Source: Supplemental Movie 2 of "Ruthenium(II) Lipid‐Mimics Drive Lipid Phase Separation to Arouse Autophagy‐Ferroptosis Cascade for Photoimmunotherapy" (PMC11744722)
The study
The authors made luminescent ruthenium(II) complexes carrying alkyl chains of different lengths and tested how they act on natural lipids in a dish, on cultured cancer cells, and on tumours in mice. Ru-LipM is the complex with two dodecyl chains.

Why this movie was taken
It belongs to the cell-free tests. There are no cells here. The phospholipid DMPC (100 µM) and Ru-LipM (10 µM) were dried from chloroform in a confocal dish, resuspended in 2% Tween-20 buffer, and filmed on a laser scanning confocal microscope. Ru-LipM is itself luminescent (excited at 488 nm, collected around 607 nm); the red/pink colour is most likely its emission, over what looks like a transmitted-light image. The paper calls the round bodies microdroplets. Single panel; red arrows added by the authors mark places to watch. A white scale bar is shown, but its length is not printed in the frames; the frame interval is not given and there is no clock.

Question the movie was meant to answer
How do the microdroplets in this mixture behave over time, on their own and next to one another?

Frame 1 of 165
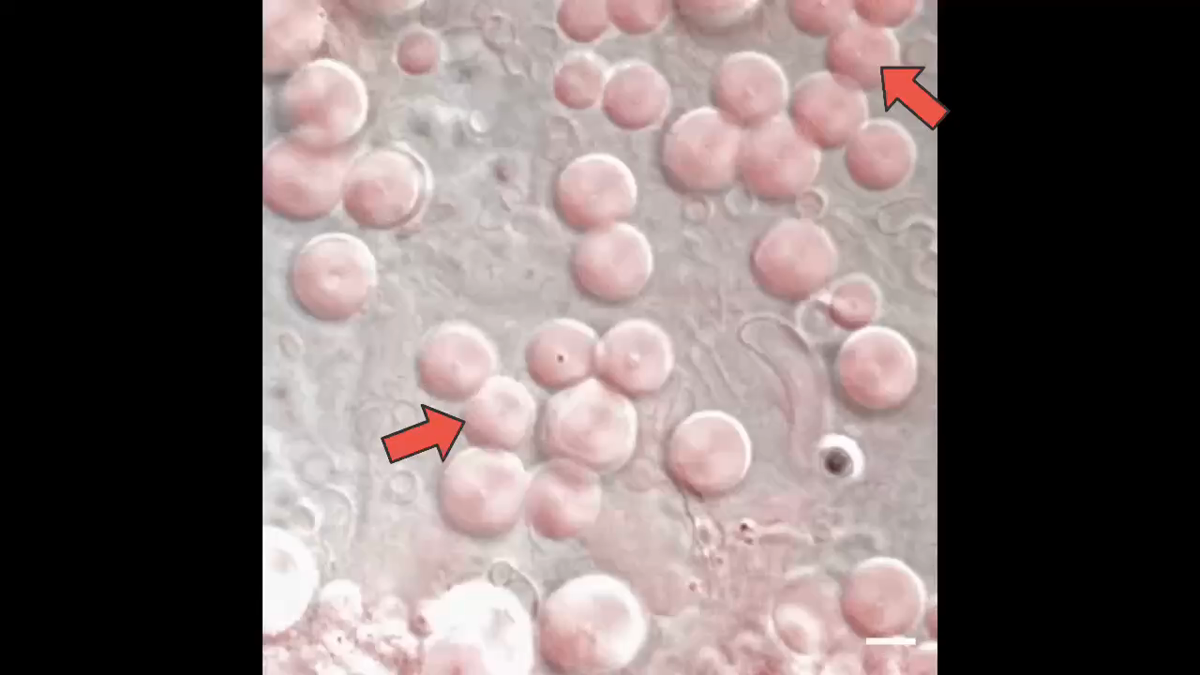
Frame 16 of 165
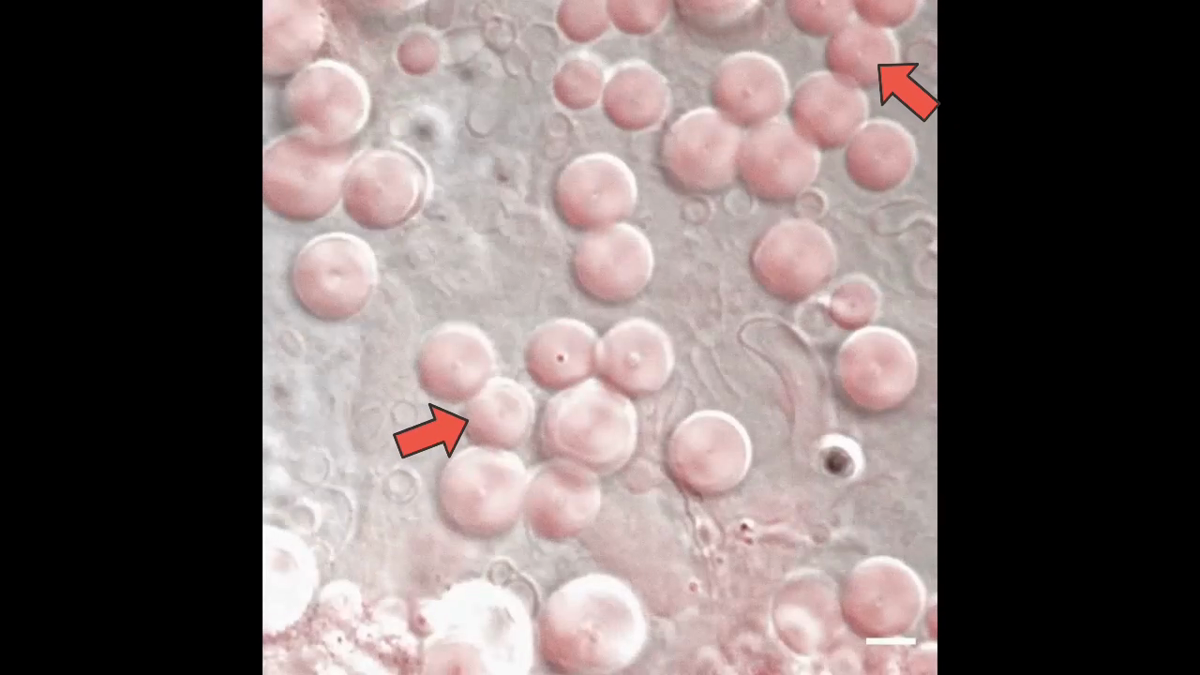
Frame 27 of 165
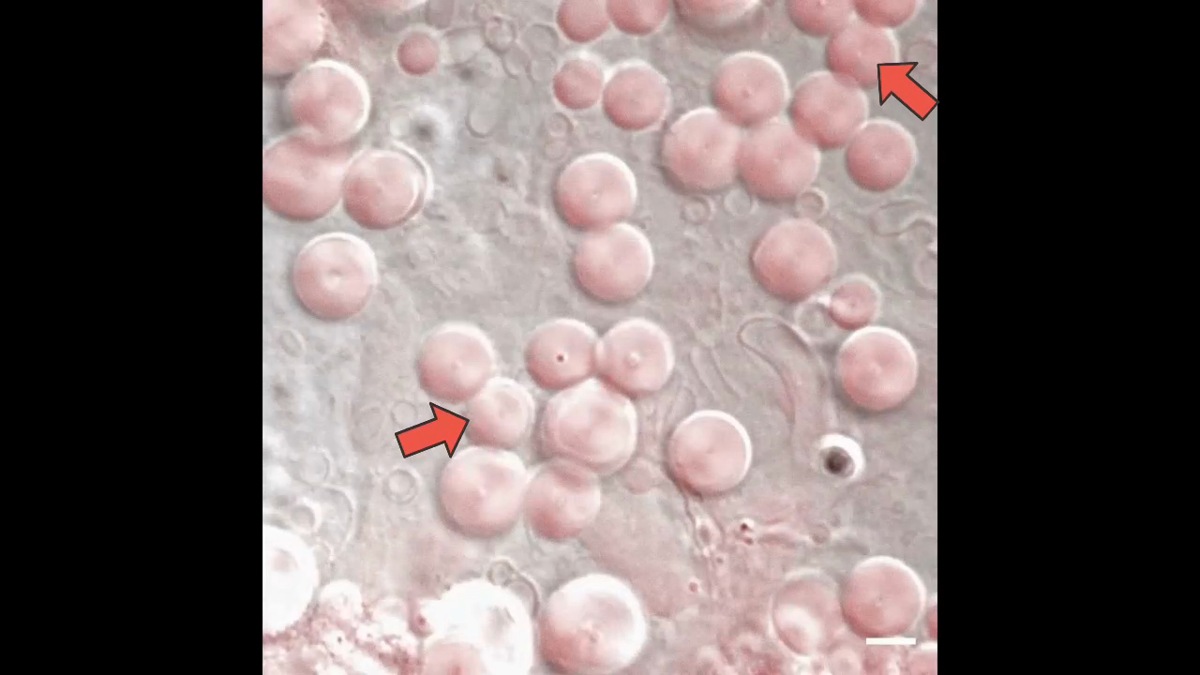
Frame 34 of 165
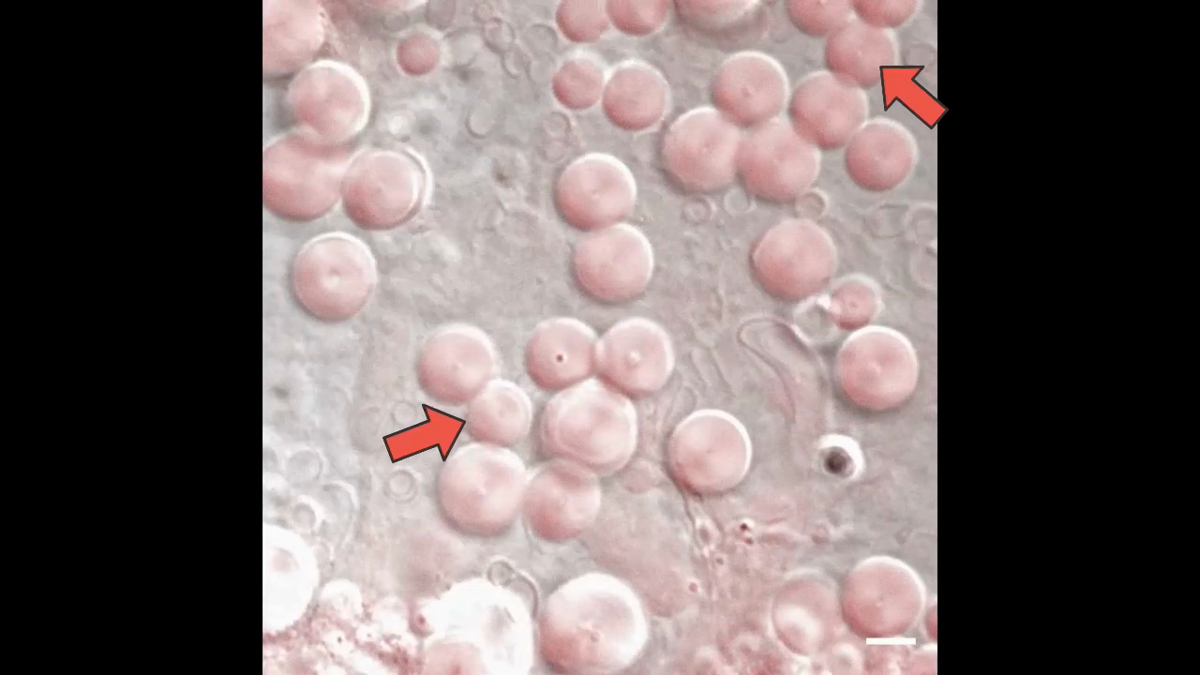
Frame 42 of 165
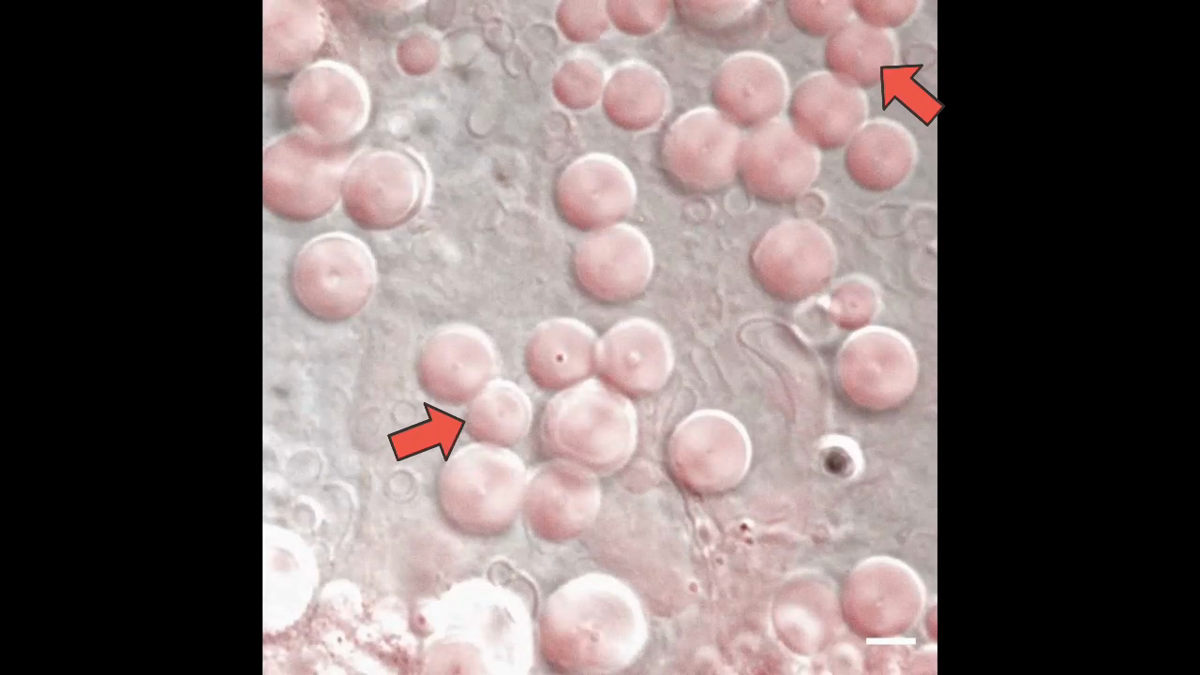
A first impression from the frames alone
The two lost droplets follow different kinetics: steady shrinkage in one, a long lag then rapid collapse in the other. Seen: the lower droplet narrows at most image refreshes from frame 1 to 94 and is gone by about frame 108. The upper one is nearly unchanged to frame 87, a quarter narrower at 94 and gone by about 108. Cubing the widths in the notes gives a lower-droplet volume (sphere assumed) of roughly 0.7, 0.5, 0.4 and 0.25 of the start at frames 49, 64, 79 and 94, a near-constant loss per image. Inference: the lower droplet acts as an internal clock. It loses about the usual amount in the step when the upper one suddenly loses more than half its volume, so a longer recording gap does not easily explain that collapse. Smooth shrinkage fits ripening or slow draining. Lag then collapse fits a triggered event, such as rupture of the interfacial film at a contact. Two loss routes may operate in one dish.

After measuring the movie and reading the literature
Two lipid droplets vanish on different time courses
In one film, one of two vanishing lipid droplets shrinks from the start while the other keeps nearly its full width and then disappears quickly, but with only seven images of each the film cannot show whether these are two mechanisms or one.

What cannot be tested comes first. The film has no time stamps, one focal plane, and two marked losses. Two droplets cannot establish two kinds of loss.

What is seen: both marked droplets disappear between the seventh and eighth of only 11 distinct images. The lower shrinks from the start, to about 0.7, 0.55, 0.43 and 0.3 of its volume at images 4 to 7, by two methods. The upper keeps its width within about 1 px through image 6, loses about a sixth of it, and is gone. The contrast the first reader saw is real.

Two details were wrong. The upper droplet is not idle: the lower part of its outline retreats steadily, about 7 px before the collapse. The lower droplet does not lose a constant amount: its last step is about twice the usual. In 2 of 2 droplets the largest loss comes last. That suits one accelerating process with different lags, which I prefer at about even odds. The evidence is thin: acceleration in the lower droplet rests on one step, and a lag followed by a straight line fits almost as well.

A long recording gap is unlikely. Twelve stable droplets and four background patches show no jump at the critical steps. Simple ripening by size is also disfavoured: 3 of 3 small droplets followed grow, and 13 of 17 unmarked droplets end larger; four do not, including one that lost about 3 px of radius in a single step and then stopped.

Where the material goes is not settled. Circle fits show little gain in 4 of 5 touching neighbours, but edge tracking shows neighbours advancing 7 to 14 px into the gaps while their far sides move less. This may be displacement plus the general growth of droplets, or real uptake. The authors' word, fusion, therefore stands as possible; escape into the detergent medium is equally open.

In Movie 1, 2 of 2 hand-picked vanishing droplets hold steady and then collapse. One collapse coincides with a field-wide image change, leaving one clean case, and that droplet's colour faded slowly beforehand. The other faded without shrinking much, unlike Movie 2.

The paper reports fusions but no time courses in the passages and Figure 1 panels I read. The nearest work opened shows accelerating transfer between touching fat-cell droplets, driven by a protein. What remains new is a similar-looking course without protein. Deciding needs time-stamped stacks, many losses, a volume budget and a low-light control.

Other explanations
Kinetics: (1) Two routes, gradual draining and triggered film rupture (about 25%). For: flat then collapsing width in the upper droplet; pairUp loses about 3 px of radius in one step (images 8-9) and then stops. Against: one droplet per class; prior one-sided retreat in the upper. (2) Contact geometry hides a similar steady loss in the upper droplet (about 15%). For: steady lower-edge retreat, hidden top. Against: flat width. (3) Long recording gap or splice (<5%), against a check. (4) Detachment or focus change (about 5%): the upper-right neighbour shifts by about 7 and 6 px at images 7 and 8, but outlines stay sharp.

Fate, separately: fusion or contact transfer into neighbours (plausible, about 45%) versus dissolution or emptying into medium or film (about 45%); undecided. Ripening by droplet size alone is disfavoured: 3 of 3 small droplets followed (radius 21-25 px) grow, and 13 of 17 unmarked droplets end larger, 4 do not (pairUp, nL_above, isolL, R3). Light-triggered rupture by the photosensitiser: untested.

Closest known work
PMC9989828 (opened), nearest: Cidec-mediated transfer between touching lipid droplets in cells; donor loss starts slowly and accelerates, fitted as exponential. Same: touching droplets, slow start, fast end. Differs: protein-driven triglyceride transfer with a measured growing acceptor. Left as new: only that a similar-looking time course occurs in a protein-free phospholipid/ruthenium-lipid mixture. PMC4755750 (opened): CIDEA, donor shrinks while acceptor grows. PMC11744722 (source, opened): reports fusions. Not opened, abstract openings only: PMC8217494 (coacervates resisting Ostwald ripening) and PMC9208007 (Tween-20 remodelling of vesicles).

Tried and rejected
Upper circle fit alone (mixes bright rim and pink edge, exaggerates early shrinkage; ray tracking added). Redness chords (noisy from compression). Top-left neighbour fit (unstable). Neighbour volume budget: circles and rays disagree, so my earlier statement that neighbours do not gain the volume is withdrawn. Movie 1 half-width after colour loss (meaningless). Long-gap explanation (no support). Size-only ripening.

